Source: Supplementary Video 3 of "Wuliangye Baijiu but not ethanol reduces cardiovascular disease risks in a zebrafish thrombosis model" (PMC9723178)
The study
The authors use arachidonic acid (AA) as a thrombosis-inducing treatment in zebrafish embryos, and test whether prior exposure to aspirin (positive control drug), Wuliangye Baijiu (a Chinese distilled liquor) or plain ethanol changes the outcome.

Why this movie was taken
It is one of five blood-flow movies, one per group (control, AA, AA-aspirin, AA-Wuliangye, AA-ethanol). By caption and file order this is AA-aspirin: 22.5 mg/L aspirin from 48 hours post-fertilization, then 30 µM AA for 45 min at 72 hours. Unsure: the highlighted sidebar files are labelled "0.3%...", a dose used for Wuliangye and ethanol, not aspirin; they may be earlier recordings. The line appears to be Tg(gata1:DsRed), with red fluorescence in blood cells. One whole embryo is shown in a screen recording of the microscope software; the thumbnails at right are not data. For flow videos, embryos were held in 1% low-melting agarose without anaesthesia. Playback was slowed to 6 frames per second; real frame interval and scale are not given.

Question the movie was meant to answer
Where are the labelled blood cells, and how do they move through the embryo under this treatment?

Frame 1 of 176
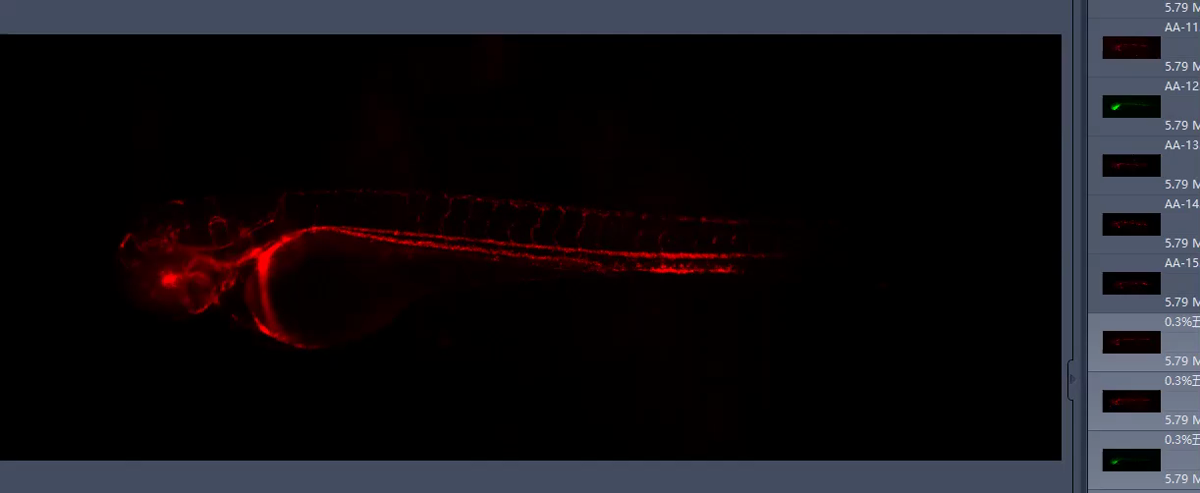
This is the closed circulation of a roughly three-day zebrafish, traced by red blood cells that make DsRed from the gata1 promoter. Normally the heart pumps blood through the gill arches to the head and into the dorsal aorta. Blood turns back in the tail into the caudal and posterior cardinal veins, while side loops run through the intersegmental vessels and the dorsal longitudinal vessel. The common cardinal veins return it across the front of the yolk to the heart.

Arachidonic acid is known to feed cyclooxygenase, whose product thromboxane A2 activates thrombocytes; aspirin blocks that enzyme. Thrombocytes are not the labelled cells here, so any clot must be inferred from red cells that pile up, slow or go missing. Treatment preceded filming, so onset will not be seen, and the aspirin assignment rests on caption and file order.

Red cells now fill the main trunk artery and vein as two parallel tracks, and lie more sparsely in intersegmental and dorsal vessels and the head. Both main vessels are much brighter in the tail than just ahead of it, and the ventral one is beaded. In this zebrafish model arachidonic acid raises red cell content in the tail (PMC10198549), so this could be accumulation, although blood-forming tissue beside the caudal vein may add signal. The band along the front of the yolk, probably the common cardinal vein, is densely filled, which fits normal venous return or pooling. Beyond the bright stretch signal fades toward the tail tip, through weak perfusion or poor focus. One frame cannot show flow.

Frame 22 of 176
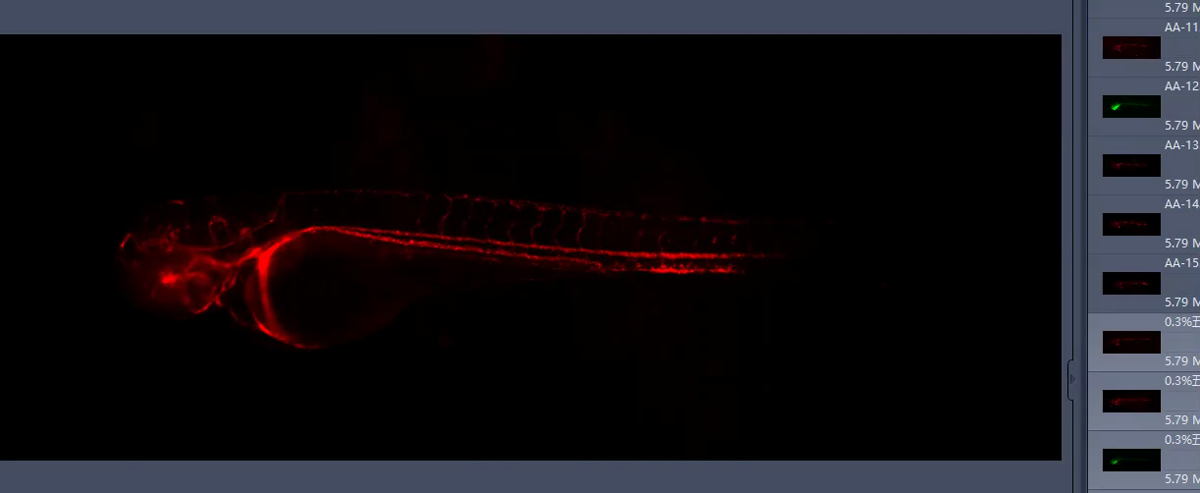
The trunk circulation is running but the tail circulation is not. Along the trunk, clusters of red cells creep tailward in the dorsal artery and headward in the vein, the vein's clusters by about a fifth of a body segment over this interval. Both streams slow progressively toward the rear. Behind the last intersegmental vessel with changing cells, about where the beaded caudal vein plexus starts, every DsRed bead stays in place in artery, vein, dorsal vessel and intersegmental stubs. This is probably blood held in a blocked or unperfused tail, with arterial flow turning back through the open segments ahead of it. The gradual slowing argues against a display that failed to refresh. The cause lies before filming and no clot is directly labelled.

The heart is beating and passes red cells on twice. Cells first show beside the yolk, then as a long curved streak, then as a patch nearer the gill arches, and a second patch forms before the region thins again by this frame. Each camera image is shown for about three frames, so these are successive images of a beat. The common cardinal vein stays filled while feeding this heart. A motionless tail does not suggest full aspirin protection in this embryo.

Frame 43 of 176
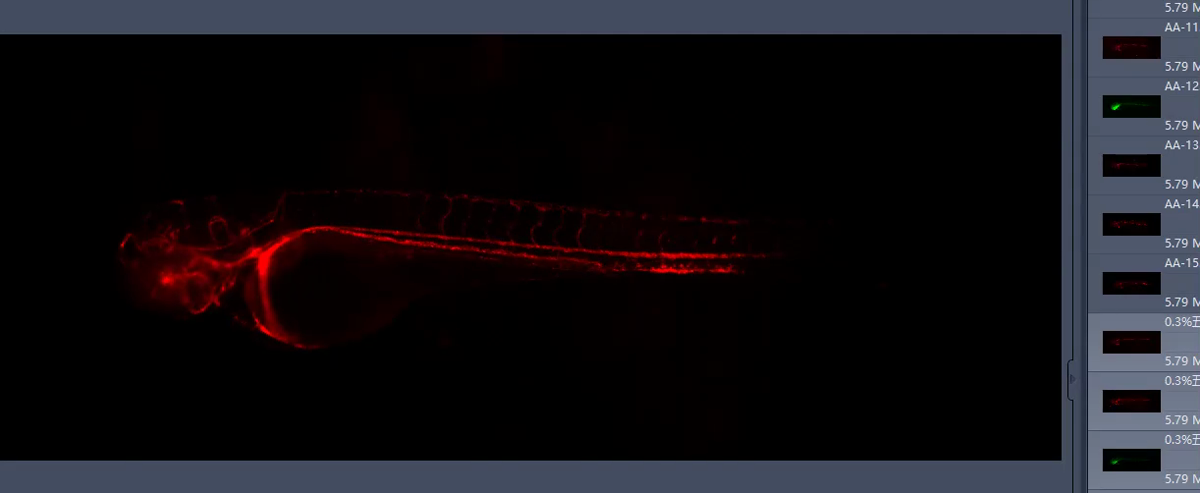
The heart completes one clear pass of blood from inflow to outflow. DsRed-positive red cells first bulge at the pericardial edge beside the yolk, where the common cardinal vein should deliver blood into the atrium. They then form a long streak, gather as a patch closer to the gill arches with a thin line toward the outflow, and are reduced to scattered cells by this frame. These are successive camera images, so the order probably belongs to a single beat, with the atrium filling the ventricle and the ventricle emptying into the arches.

This output still drives the trunk. Clusters go on creeping tailward in the artery and headward in the vein, and in one mid-trunk intersegmental vessel individual cells climb from the artery toward the dorsal vessel, as in an arterial segment. The tail keeps exactly the same beads in every vessel. It shows no growing pile-up because nothing moves in or out, so this steady pattern means stasis and not continuous supply. Partial obstruction therefore persists under the presumed aspirin-plus-arachidonic-acid treatment.

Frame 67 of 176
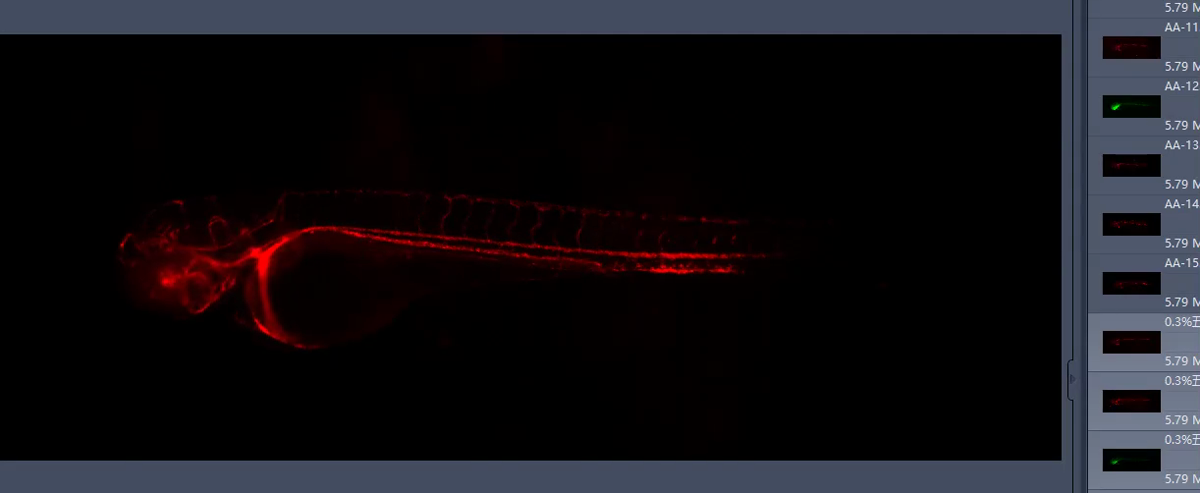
The heart keeps moving red cells, and this interval shows more clearly where they leave it. DsRed-positive cells gather as a dense, short streak in the pericardial space, thin out, then form a fine curved line joining the yolk edge to a small spur beneath the gill arches. By this frame the line has gone and the spur has faded too. The spur is probably the outflow tract or ventral aorta, which feeds the arches. Its signal drops together with the heart's in a single camera image, which suggests that cells were ejected forward, though wall motion carrying it out of focus could look similar. The second filling is sparse, so little blood may have followed to replace them.

The common cardinal vein remains packed. Arterial and venous clusters keep creeping in opposite directions along the trunk, and cells still climb the same mid-trunk intersegmental vessel, so ejected blood is reaching the body. An open route from heart to arches argues against blockage at the outflow; the obstruction lies far downstream, where the tail's red cells remain motionless.

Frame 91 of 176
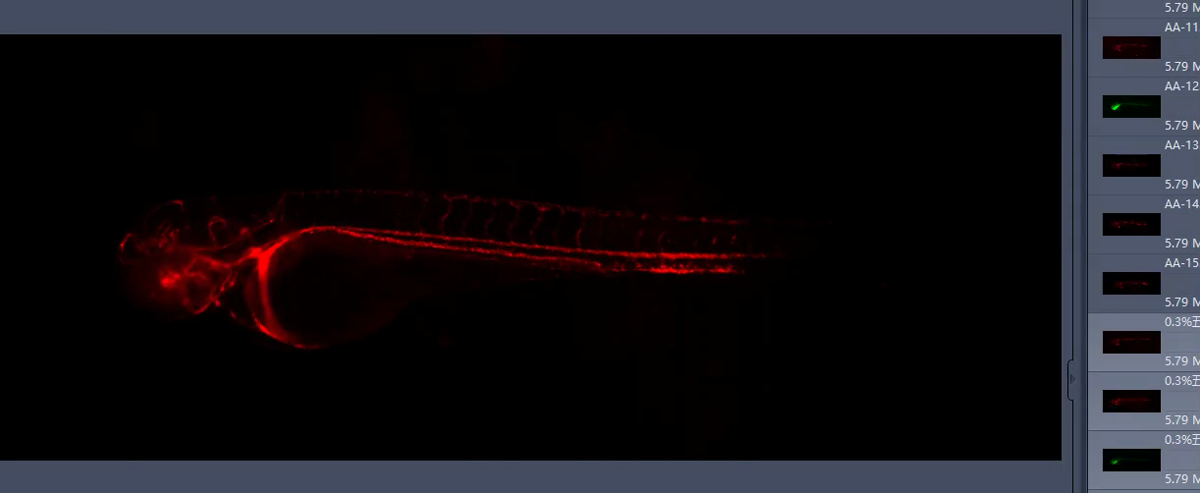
The heart fills again and sends red cells toward the gill arches, so the outflow signal lost in the previous interval was a passing phase and not a lasting blockage. DsRed-positive cells first form a dense streak against the yolk, where the atrium should receive blood from the common cardinal vein. They then gather as a patch nearer the arches, and the spur beneath them reappears in the very next camera image, as expected if the ventricle has ejected into it. A second patch forms there shortly before this frame. Now only a small spot and a fine line remain, the spur is bright, and the hindmost arch vessels look more beaded. This fits blood entering the ventral aorta and arch arteries, although heart-wall movement may contribute.

The common cardinal vein stays packed, and trunk clusters move on by roughly the same small step per beat as before, tailward in the artery and headward in the vein. The tail beads have not moved despite these renewed ejections, so pump output alone is not clearing the stalled region. How much aspirin contributes cannot be told from this embryo.

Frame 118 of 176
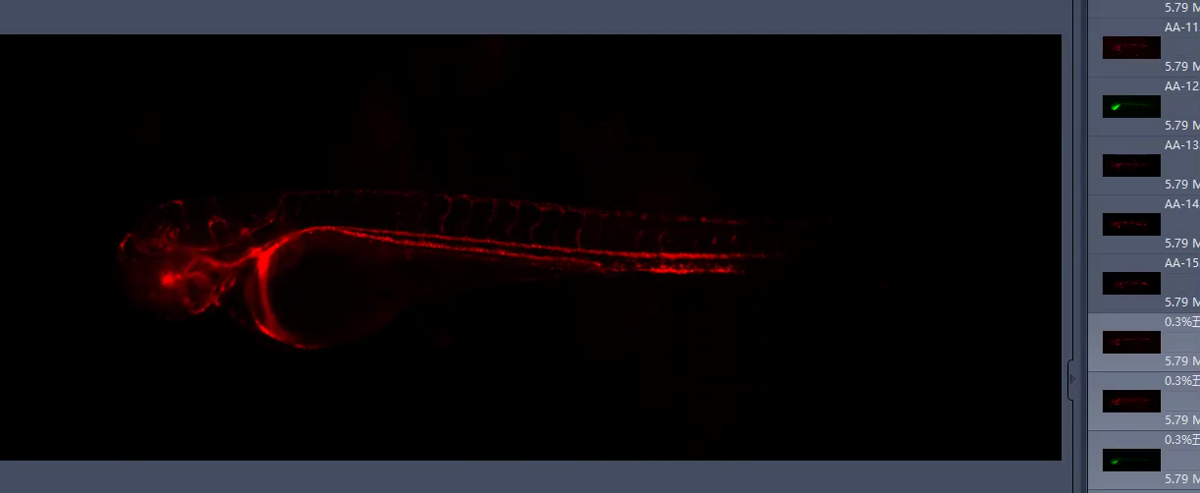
The heart goes on filling and emptying, and for a moment red cells occupy two parts of it at once. From the fine line seen earlier, DsRed-positive cells form a streak reaching the yolk with a thinner portion nearer the arches, probably the atrium and the entrance to the ventricle along one curved stream. In the next camera image they are packed into a compact patch near the arches. They then thin out, bulge again beside the yolk, collect as a second oblique streak, and have largely cleared by this frame, with the spur beneath the arches dimmer too. Successive ventricular fillings come about 13 frames apart, a regular rhythm although real time is unknown.

The clearing recurs without the heart retaining a fixed mass of cells, so nothing suggests pump failure or a clot lodged in the heart. Trunk clusters keep creeping, and cells climb toward the dorsal vessel in a second intersegmental vessel, closer to the stalled region. Behind it the tail remains motionless, so flow still turns back at the same level and has not been restored further.

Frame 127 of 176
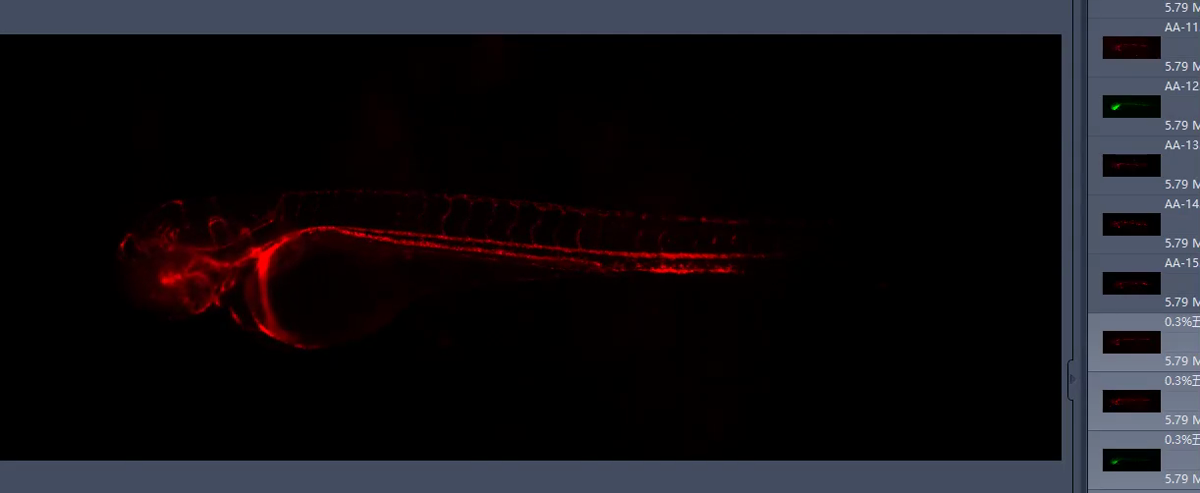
The heart refills from its venous side, and this closer sampling gives the best evidence so far that red cells cross it from inflow to outflow. The heart starts nearly clear, with only scattered DsRed-positive cells in the pericardial space. Cells then collect as a short streak against the lower front of the yolk, where the common cardinal vein should empty into the atrium. By this frame that streak has thinned, and a compact, elongated group lies closer to the gill arches, probably in the ventricle. The atrium contracting and pushing its blood through the valve would produce this handover. The same order has recurred in earlier beats and these are successive camera images, so it is unlikely to be a mixture of beats.

The common cardinal vein stays packed while the heart draws from it. Over these few images arterial clusters shift slightly tailward and venous clusters slightly headward, so pumping still moves trunk blood under the presumed aspirin-plus-AA treatment. The tail's red cells hold their places.

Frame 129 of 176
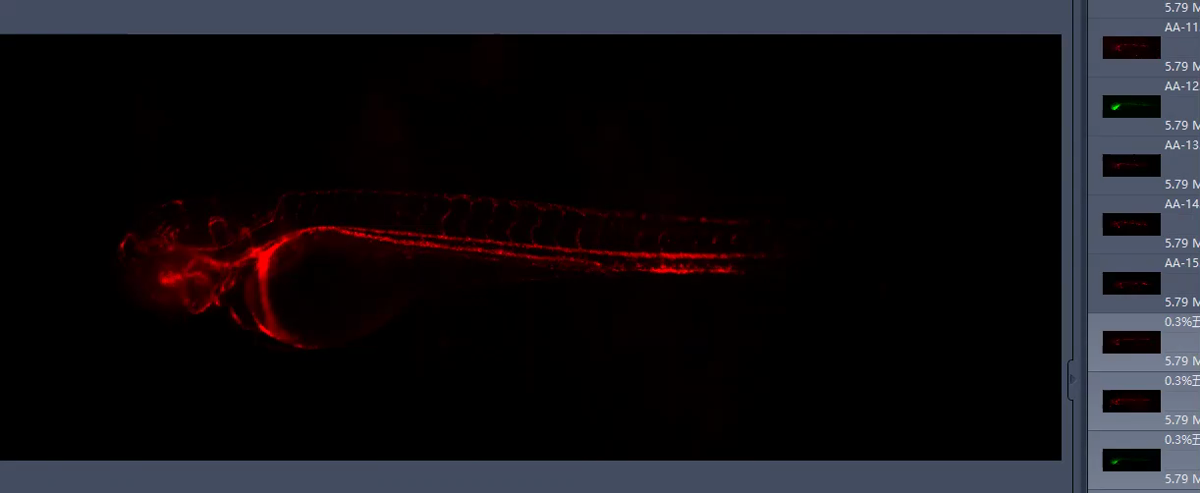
The heart is caught at the same instant as before, because the slowed recording repeats one camera image here. The elongated group of DsRed-positive red cells, probably in the ventricle, stays between the yolk edge and the gill arches, and the trunk's arterial and venous clusters, which have advanced with nearly every new image, also stay put. Since everything that normally moves stops together, the hold is not evidence of cells stuck to the heart wall or of stalled trunk blood. A clot would have to keep the group there through later beats.

The fine pattern in some intersegmental vessels looks crisper, which comes from the picture being refreshed and not from red cells redistributing. The interval adds nothing for or against aspirin protection. It also shows how the tail differs: its cells are motionless in the intervals when the trunk moves as well, which a repeated image cannot explain.

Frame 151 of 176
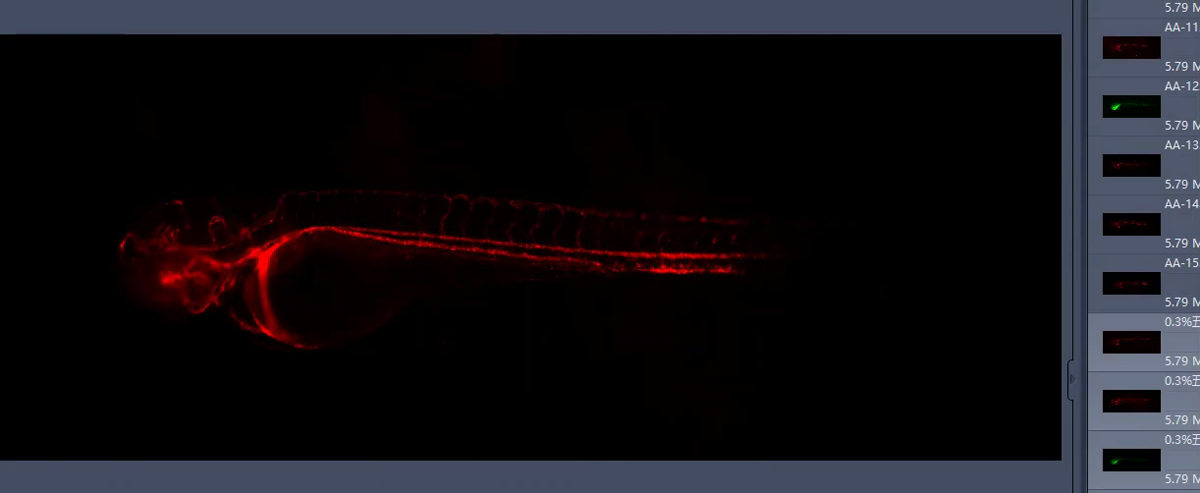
The elongated group of red cells that held its place in the last note leaves the heart, which weakens any reading of it as cells stuck to the wall. It has all but vanished from the pericardial space in the next camera image, as expected if the ventricle has just emptied, although the spur beneath the arches is dimmer and does not show their arrival. Cells then bulge beside the yolk and return as an oblique streak that shifts toward the arches and breaks up, a second filling. By this frame they form a longer, thinner curve reaching the yolk edge, probably because a third filling now extends from the atrial side toward the ventricle.

The common cardinal vein stays packed. In the trunk the arterial clusters resume their tailward creep and the venous ones their headward creep at the same slow pace, confirming that the brief hold was not a stop. The tail beads stay fixed through these beats. The heart therefore receives and clears blood late in the recording while the tail remains cut off; aspirin's share in this is untested.

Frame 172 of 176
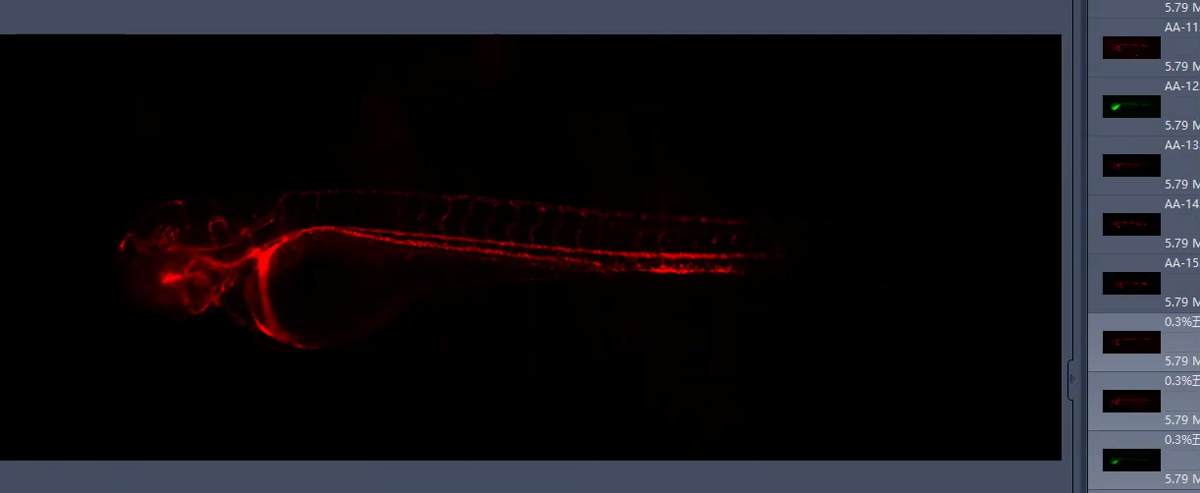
The heart first packs the stream of red cells seen in the last note into a compact group near the arches, probably the filled ventricle. In the next camera image the group is nearly gone while the spur beneath the arches brightens, which fits ejection into the outflow tract. A weaker pass follows: DsRed-positive cells bulge beside the yolk, then form a faint line close to the spur, and by this frame the pericardial space is nearly empty again. The order is atrium, ventricle, outflow in both. The weaker filling is not evidence of falling output, since similar sparse fillings were followed by fuller ones earlier.

The common cardinal vein remains packed, and trunk clusters continue to creep, venous ones headward and arterial ones tailward, slowing toward the rear. Behind the last perfused segment the tail cells are where they were at the start. The heart still receives and clears red cells late in the recording, but perfusion stops short of the tail. This split is compatible with an established caudal obstruction; aspirin's contribution cannot be judged without other embryos.

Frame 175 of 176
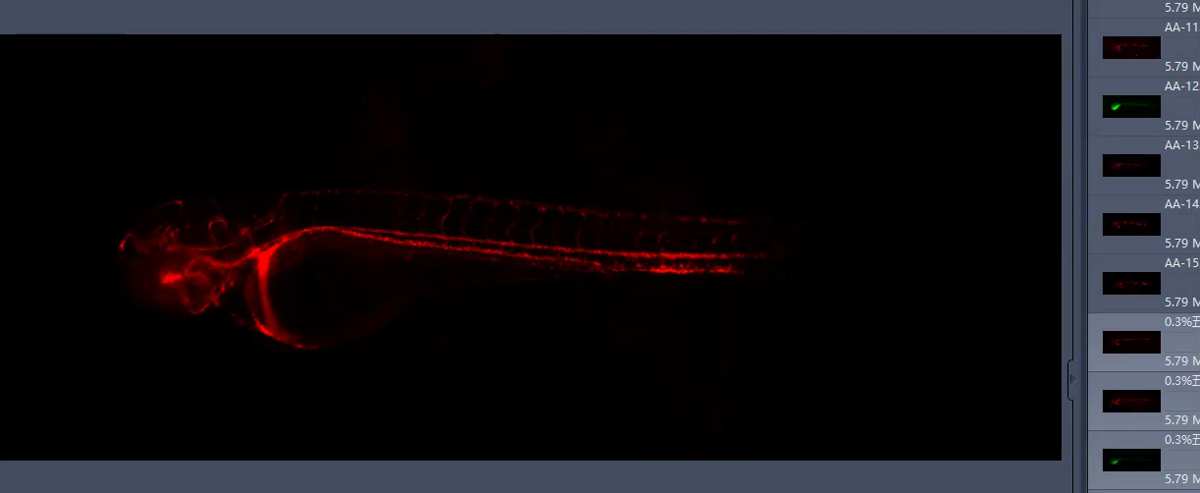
The heart stays in the nearly empty state of the last note, with only faint DsRed-positive red cells in the pericardial space and no new streak on the atrial side. Unlike the earlier hold, this is a new camera image: in the trunk, venous clusters have advanced slightly headward and arterial ones slightly tailward. One image is a fraction of a beat, so the heart is probably between fillings. It is not evidence that the heart has stopped, because similar near-empty states were followed by refilling earlier.

The common cardinal vein and gill arches keep their red cells in the same pattern, and the tail beads again do not move. One anterior intersegmental vessel looks slightly fainter, perhaps because a few cells moved on, but the difference is too small to interpret. The interval is consistent with the slow trunk flow and stalled tail seen throughout and adds nothing about aspirin protection.

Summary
The embryo's heart drives red cells carrying gata1-driven DsRed through the gill arches to the head and trunk, and the cardinal veins return them across the front of the yolk. Real time is unknown; each camera image lasts about three frames. From frame 1 to 175 the circulation is split. In the trunk, clusters creep tailward in the artery and headward in the vein, the venous ones advancing about two body segments over the recording, and cells climb some intersegmental vessels. Both streams slow toward the rear and stop at about the start of the caudal vein plexus. Behind that, red cells in artery, vein, dorsal and intersegmental vessels keep their places throughout. The heart fills and empties about every 13 frames: cells gather beside the yolk, appear nearer the arches and clear, as at 43–54, 97–103 and 151–159. The hold at 127–129 is a repeated camera image. Arachidonic acid treatment came before filming, so the onset of tail stasis was not seen.

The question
The movie answers much of it. Red cells occupy the main trunk vessels, common cardinal vein, gill arches and head, with sparser cells in intersegmental and dorsal vessels, dense motionless cells in the tail and few at its tip. Direction is clear in the trunk; absolute speed is not, because scale and frame interval are missing. In the control movie moving cells reach the tail tip. The arachidonic acid movie shows the same moving trunk and motionless tail as this one, the Wuliangye movie shows motion into the tail, and the ethanol movie is almost still. This embryo therefore shows no rescue of tail flow, although aspirin reduced tail accumulation on average in a closely similar assay (PMC10198549). One embryo per group, of uncertain identity here, cannot decide the drug's effect.

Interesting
The tail stasis could be a clot in the caudal vein, blockage elsewhere in the tail, or flow too weak to reach it. I am confident of the motionless pattern, less of the cause. A slow trunk stream ending near the last perfused intersegmental vessel fits arterial blood turning back there. A thrombocyte reporter and a vessel reporter would locate any clot.

The bright, beaded ventral tail signal may combine trapped red cells with erythroid cells lodged in caudal hematopoietic tissue. Confidence is low to moderate. Comparing the same region before and after treatment would separate them.

The heart holds few red cells while the common cardinal vein stays packed; in the control the heart is densely filled and among the brightest structures. Reduced return, with cells retained in the tail and veins, would fit the drop in heart red cells reported for this model, but exposure and orientation differ between movies. Confidence is moderate. Heart output and vein width in all groups would test it.

A bright patch low in the head fades after about frame 20, recovers near 96 and fades again by 129. It drifts over many beats and does not pulse with them, so slow change in red cell content of an eye or head vessel is likelier than a heartbeat signal; focus could contribute. Confidence is low.

